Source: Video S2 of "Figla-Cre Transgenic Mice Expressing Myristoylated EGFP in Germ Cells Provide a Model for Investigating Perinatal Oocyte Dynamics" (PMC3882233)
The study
The authors make reporter mice with green germ cells and red somatic tissue, and use cultured newborn ovaries to study the period around birth, when primordial follicles form and oocyte numbers are known to fall.

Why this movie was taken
It follows a normal (Figla-EGFP/Cre; mTomato/mEGFP) ovary, removed around the day of birth, on about days 2-3.5 of culture; another movie covers the first day. Germ cells carry membrane EGFP plus weaker cytoplasmic EGFP (green); somatic cells carry membrane Tomato (red). Single panel, confocal Z projection (9-11 planes, 10 µm apart, 20x objective). The printed clock runs from 1645 to 4195 min; 256 frames fit one every 10 min. Scale bar 50 µm. The white square marks a region with an oocyte cyst (a cluster of germ cells); arrowheads mark individual oocytes the authors follow.

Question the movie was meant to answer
How do oocytes and the somatic cells around them behave over this period, in the square, at the arrowheads and across the ovary?

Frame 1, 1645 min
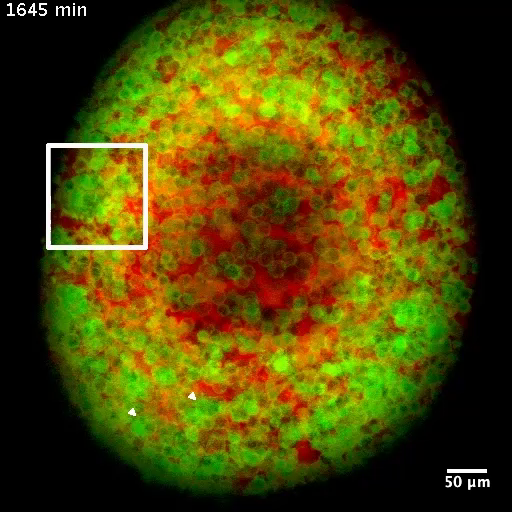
This newborn mouse ovary is in the period when it sets up its lifetime store of eggs. Germ cells that divided without fully separating lie in cysts. In vivo, somatic pregranulosa cells push between them, the cysts break apart, many oocytes die, and survivors, arrested in meiotic prophase, become enclosed singly as primordial follicles. Figla-driven Cre switches oocytes from membrane Tomato to membrane EGFP, while somatic cells keep Tomato, so the two partners can be followed separately. The movie asks whether oocytes stay put, move or disappear as somatic cells rearrange around them.

At about 27 hours of culture the ovary is still packed with oocytes, many outlined by an EGFP membrane ring roughly 15-20 µm across. They crowd the periphery, and the boxed group sits as a tight cluster whose cell borders are hard to separate, consistent with an unbroken cyst. Toward the centre, Tomato-positive somatic tissue fills wider spaces and more oocytes stand apart, fitting the earlier follicle formation known for the medulla. The centre is also dimmer, however, perhaps because it lies deeper, and the projection stacks cells from different depths, so apparent contact does not prove a shared cyst. Movement and loss cannot be judged from one frame.

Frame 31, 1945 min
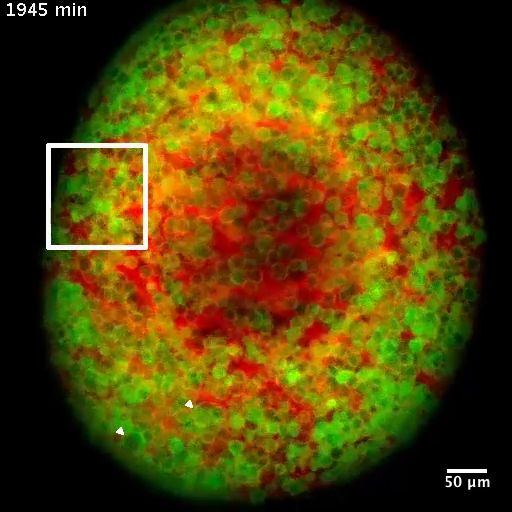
Somatic cells and oocytes are rearranging around each other, and the boxed cyst is loosening. At the start its germ cells formed one bright mass at the ovary's edge; five hours later the mass has given way to smaller, more separate EGFP-positive cells with Tomato-positive tissue between them. This fits pregranulosa cells pushing in and breaking the cyst apart, but some members could have died or moved to another depth, so dispersal and loss are not yet distinguishable. Just below the box, somatic cells now line up in longer strands, and near the lower edge another strand runs between oocyte groups.

The outer followed oocyte comes into view within the first two hours or so as a dark-centred EGFP ring, beside an intensely EGFP-positive cell that at first covers it. At about 24 µm early on and 26 µm now, it is already wider than most neighbours, so a large oocyte has probably been uncovered rather than formed here. Once visible it creeps only about 5 µm toward the margin. The inner marked group moves roughly 10 µm together with the tissue around it, so shared spreading or drift is likelier than independent migration. Central oocytes remain grouped within somatic tissue.

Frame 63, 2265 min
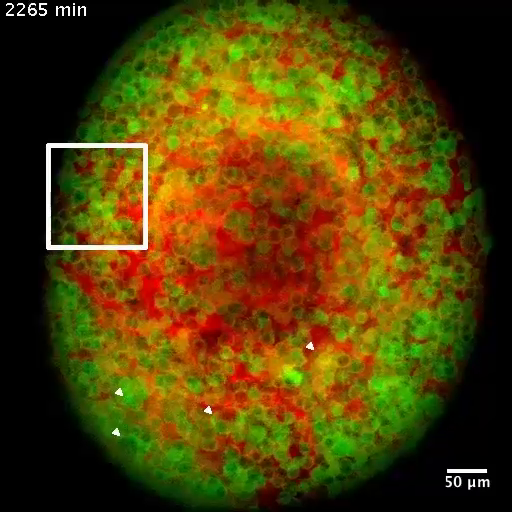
The ovary keeps spreading and remodelling slowly, while a few oocytes change much faster. Of the bright pair noted earlier, one stays intensely EGFP-positive but becomes irregular; its partner fades within about two hours and can no longer be picked out, and another bright oocyte nearby also disappears. Loss that quick, without a matching shift of neighbours, would suit oocyte death and clearance, but movement between depths or falling EGFP brightness could look the same.

The outer followed oocyte moves only about 5 µm and its ring blurs, though the cell stays in place. The spot marked for the inner oocyte shifts roughly 25 µm inward, but the EGFP-positive group first seen there moves only about 7 µm and loosens, while a Tomato-filled hollow opens beside it and a somatic strand above slides inward. That displacement therefore probably does not belong to a single crawling oocyte; a different cell may be emerging from beneath the group as the tissue stretches. Of two newly marked oocytes, one drifts outward and the other barely moves. In the box, germ cells stay interspersed with somatic tissue, so the loosened cyst has not re-formed.

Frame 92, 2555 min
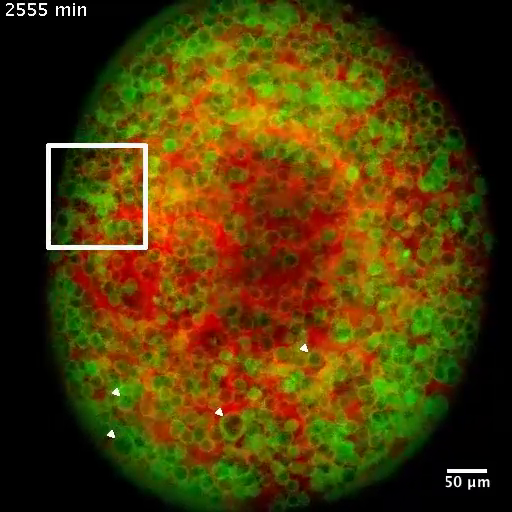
One intensely EGFP-positive oocyte breaks up while another, unusually large oocyte comes into view. The remaining bright cell of the earlier pair rounds up and holds its place but shrinks, its bright area falling by about a third over four hours; in the last 40 minutes it dims and splits into irregular EGFP-positive bodies. Its neighbours stay put, so shrinkage followed by fragmentation fits death better than drift or a change in depth, although nothing here marks death. In other live imaging, perinatal mouse oocytes also break into membrane-bound vesicles (PMC12796176).

The marked oocyte in the lower ovary appears over about an hour as an EGFP-membrane ring closing around a hollow that already held Tomato signal. The ring is about 29 µm across as soon as it closes near 2375 min and about 30 µm now, while most neighbours remain 15-20 µm. It did not swell in these hours; a cell that was already large more probably moved into the imaged depth or was uncovered. Tomato signal inside the ring weakens, as expected if overlapping somatic cells slide away.

The other marked oocytes shift under 10 µm, consistent with slow tissue movement. In the box a bright EGFP-positive patch persists within somatic tissue, so cyst dispersal there looks incomplete.

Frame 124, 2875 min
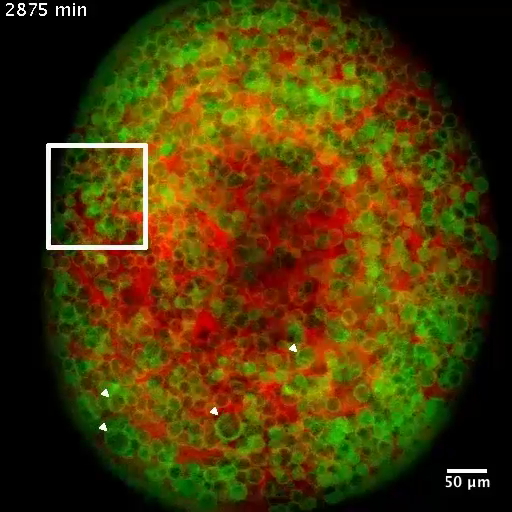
The two largest marked oocytes stay far wider than their neighbours and change size only slowly. The large lower oocyte's ring goes from about 30 to 31 µm; the outer followed oocyte, near the margin, regains a sharp ring, now about 28 µm instead of 26. Such small changes in intact rings over five hours make pre-death swelling unlikely, and could be slow growth or simply the cell's widest part coming into view. How perinatal mouse oocytes enlarge is disputed: other work reports cytoplasm from sister cells in cysts (PMC9708067), engulfed oocyte debris (PMC12796176), or mainly growth by the cell itself (PMC13226715). No joining is visible here.

The oocyte that broke up earlier is still represented by small EGFP-positive remnants, so clearance takes hours. The other two followed oocytes shift roughly 13 µm in the same direction as a nearby Tomato-rich patch, while the ovary's margins spread slightly, favouring shared tissue movement over independent crawling. In the box, the bright EGFP patch resolves into rounder, separate germ cells with somatic tissue between them, suggesting that cyst breakdown continues. An irregular EGFP-positive mass near the opposite margin likewise gives way to distinct rings.

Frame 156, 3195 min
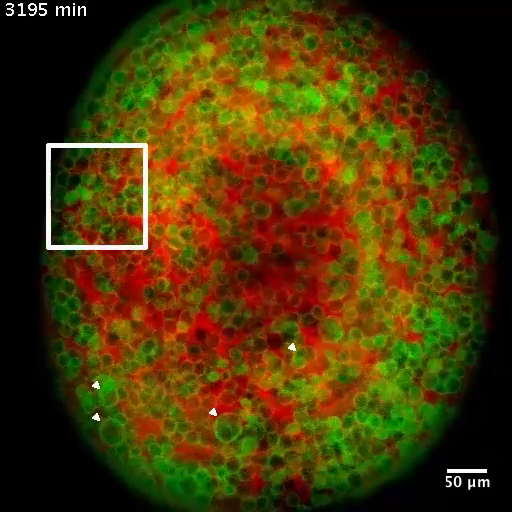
The two enlarged oocytes hold their size. Both keep intact EGFP-membrane rings about 30-31 µm across, well above the 15-20 µm of most neighbours. Five more hours without rupture or shrinkage argue further against swelling before death. This stability would fit slow growth or an enlargement that is already over, but also a large cell that has settled at the imaged depth, and no joining is visible.

The two followed oocytes near the margin each shift gradually about 15 µm in the same direction, keeping their spacing, while the two deeper ones move only about 5 µm or less. That points to local stretching of the outer tissue rather than independent crawling. The upper outer oocyte is a ring of about 20 µm; an intensely EGFP-positive cell lies against it and overlaps it by the end, so much of the bright signal there belongs to this neighbour.

In the box, germ cells spread toward the margin with somatic tissue between them, continuing cyst dispersal. Elsewhere in the cortex, rings still press together with little Tomato between them, probably unbroken nests, so breakdown is proceeding unevenly.

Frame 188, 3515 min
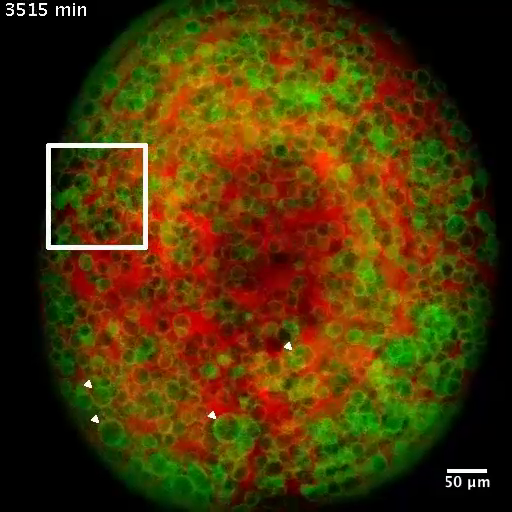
The enlarged oocytes remain stable while the tissue around them stretches. Both keep intact EGFP-membrane rings, about 33 µm for the lower one and 30 µm for the outer one, and have now stayed much larger than their neighbours for roughly ten hours. They are therefore not brief swellings, though stable size does not tell how long they will survive. Two EGFP-positive germ cells press closely against the lower oocyte. Whether its size comes from growth, fusion, cytoplasm uptake or a change in depth is still not shown.

The upper outer oocyte shifts about 10 µm toward the margin and keeps its outline, while the intensely EGFP-positive cell overlapping it spreads out and fades between about 3335 and 3435 min. The bright cell may have died, and the oocyte could have taken up part of it, but no joining can be resolved. The other followed oocytes move about 6 µm or less. In the box, bright germ cells near the margin shift outward by a similar 10 µm or so and Tomato-positive tissue persists between cells, consistent with the cortex spreading and carrying oocytes along.

In the centre, several oocyte rings fade together, mainly over the last two hours. Because the fading is shared, tissue moving or thickening in depth is likelier than simultaneous death. Dense EGFP-positive groups persist in the opposite cortex, probably nests still unbroken.

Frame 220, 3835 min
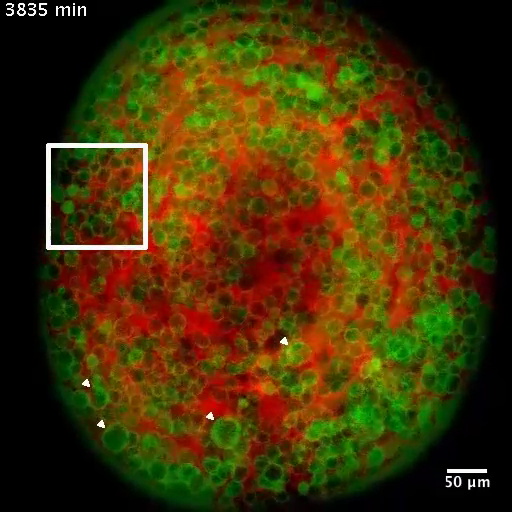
The large lower oocyte persists while two germ cells pressed against it are lost from view. Over about the first two to three hours the lower neighbour fades and the other shrinks to a faint granular patch, leaving the oocyte standing more alone, its ring still about 32-33 µm wide. The oocyte could have taken up its neighbours' contents, but neither joining nor a jump in its size is visible, so death with clearance by somatic cells, or a shift in depth, fits as well. The outer enlarged oocyte also keeps its ring and moves about 10 µm along the margin. The inner marked structure moves about 7 µm toward the centre and shows EGFP-positive borders inside a common outline, so it may be several adjoining germ cells. The other two followed oocytes hardly shift, so the tissue is deforming unevenly.

In the centre, sharper rings, some about 25 µm wide, come into view among somatic cells, supporting depth changes over mass death as the cause of the earlier fading. In the box, the irregular germ-cell mass near the margin resolves into rounder cells with Tomato-positive tissue between them, consistent with continuing cyst breakdown. Dense groups in the opposite cortex persist.

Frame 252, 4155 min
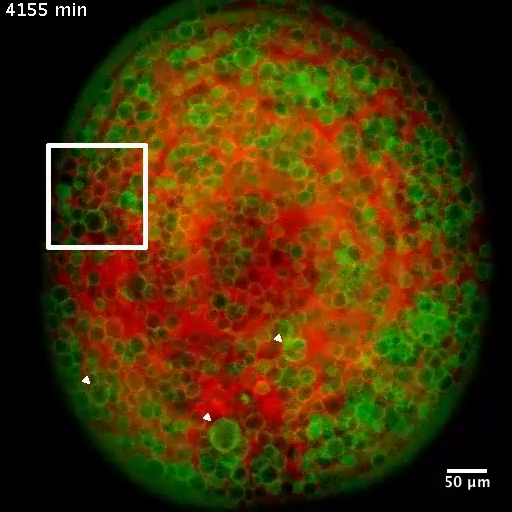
One of the two long-lived enlarged oocytes collapses abruptly. The outer one, near the lower margin, still has an intact ring about 30 µm across at 3845 min; by 3855 min the ring is gone and a compact EGFP-positive patch fills its place. EGFP at the former centre rises by about a third, while neighbouring oocytes, including the other outer followed one, stay in place with their outlines intact. The patch then fades over more than three hours. Tilting or sinking tissue would have carried the neighbours too, so rupture and shrinkage of a dying oocyte is the likelier reading, although no death marker is present. Other live imaging reports perinatal oocytes bursting into debris (PMC12796176). A day of stable size gave no warning. Nearby cortical cells dim and blur only later.

The large lower oocyte keeps an intact ring, now about 34 µm across. The inner marked structure moves roughly 9 µm and stays lobed, with EGFP-positive borders inside a common outline of about 25-30 µm, fitting adjoining or overlapping germ cells. Between these two, a round cell about 16 µm wide carries both Tomato and EGFP signal; it could be a somatic cell holding engulfed oocyte material, or an overlap in depth.

In the box, one germ cell stands out as a 25 µm ring with Tomato-positive tissue around it, consistent with continuing cyst dispersal. Dense groups in the opposite cortex remain unbroken.

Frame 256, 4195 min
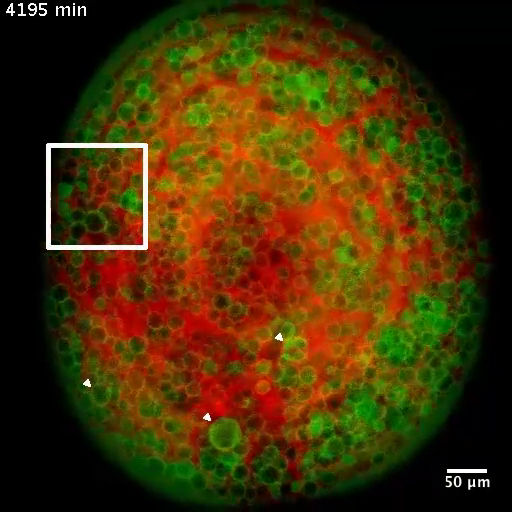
Over these last 40 minutes the ovary barely changes, as expected for tissue that remodels over hours. The large lower oocyte keeps its intact ring, about 34 µm across, ending the movie as a long-lived survivor. The outer followed oocyte stays faintly outlined and shifts only about 4 µm. In the box, the 25 µm oocyte and its neighbours hold their places among somatic cells.

The inner followed structure remains lobed, with internal EGFP-positive borders, so it is probably several adjoining or overlapping germ cells. A small bright EGFP-positive body above the large oocyte, lying in a dark space within somatic tissue, dims over about half an hour, possibly a cell remnant being cleared or something leaving the imaged depth.

Overall, cyst breakdown is uneven: the boxed cyst has loosened, while dense groups in the opposite cortex remain. Most followed oocytes appear carried by deforming tissue, while some germ cells fragment, collapse or vanish, probably including deaths. Fusion was never directly visible.

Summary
In the newborn ovary, germ cells in cysts become separated as somatic pregranulosa cells surround them, while some germ cells are lost. At 1645 min, EGFP-positive oocytes crowded the cortex, and Tomato-positive somatic tissue filled more of the centre. By 1945 min the boxed cyst had loosened. It kept a bright germ-cell patch until about 2555 min, then resolved into separate cells with somatic tissue between them from 2875 min. Dense groups in the opposite cortex persisted to 4195 min, so separation was uneven.

Oocytes mostly shifted slowly with their neighbours, suggesting transport by deforming tissue. A few changed faster: one of a bright pair faded by about 2265 min, and the other shrank and broke into pieces near 2555 min. A lower oocyte appeared near 2375 min already about 29 µm wide and reached about 34 µm by the end. Another near the margin went from about 24 µm at 1785 min to about 30 µm at 3195 min, held that size, then collapsed between 3845 and 3855 min. Its sharp, unmoved neighbours make death likelier than a change in depth for this loss; for cells that only faded, both remain possible.

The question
The movie answers the question partly. It shows that oocytes and somatic tissue keep rearranging: the boxed mass at 1645 min has become more separate cells among Tomato-positive tissue by 2265 and 3195 min, and a distinct 25 µm oocyte stands there at 4195 min. Of the four marked positions, two hold unusually large oocytes that widen slowly; one survives to 4195 min and one collapses near 3850 min. The upper outer oocyte persists while a bright cell against it disappears by about 3435 min, and the inner position ends as a lobed group, probably several germ cells. Most displacement is gradual and shared with nearby tissue. Across the ovary, rings become easier to separate, while dense cortical groups persist. The ovary stays packed with oocytes, unlike the Figla-null ovary in the paper's phagocyte movie, where EGFP-positive cells are sparse. EGFP falls by about a third across the ovary while Tomato falls by only about a tenth, so slow dimming, perhaps bleaching, cannot be counted as oocyte loss. The projection cannot establish whether somatic cells actively invade or merely fill space, or whether enlarged oocytes fused.

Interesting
1. One oocyte reaches nearly twice its neighbours' width and persists for about 30 hours, while two germ cells pressed against it disappear by about 3715 min without a jump in its size. It might have absorbed cytoplasm or debris earlier, fused, or begun follicle growth early. Other live imaging supports engulfed oocyte debris (PMC12796176) or mainly growth by the cell itself (PMC13226715). I am confident of its large apparent size, not the cause. Multicolour germ-cell labelling with thin optical sections would test fusion or transfer; FOXO3 location and granulosa-cell shape would test growth activation.

2. Cortical regions separate at different rates: the boxed cyst loosens while opposite groups stay dense. Local pregranulosa supply or cyst age could differ. I am moderately sure of the difference, since overlapping depths can mimic nests. FOXL2, laminin and intercellular-bridge staining of whole ovaries in 3D would test it.

3. Germ cells are lost in different ways: an intensely EGFP-positive oocyte shrinks over hours and fragments, whereas a large one with an ordinary ring collapses within ten minutes. Slow condensation and sudden rupture could be two routes of death, or the same route seen at different stages. I am fairly confident of the collapse and its timing, less so that these are separate routes. A live caspase reporter and a membrane-permeability dye, followed in full z-stacks every minute, would separate them.

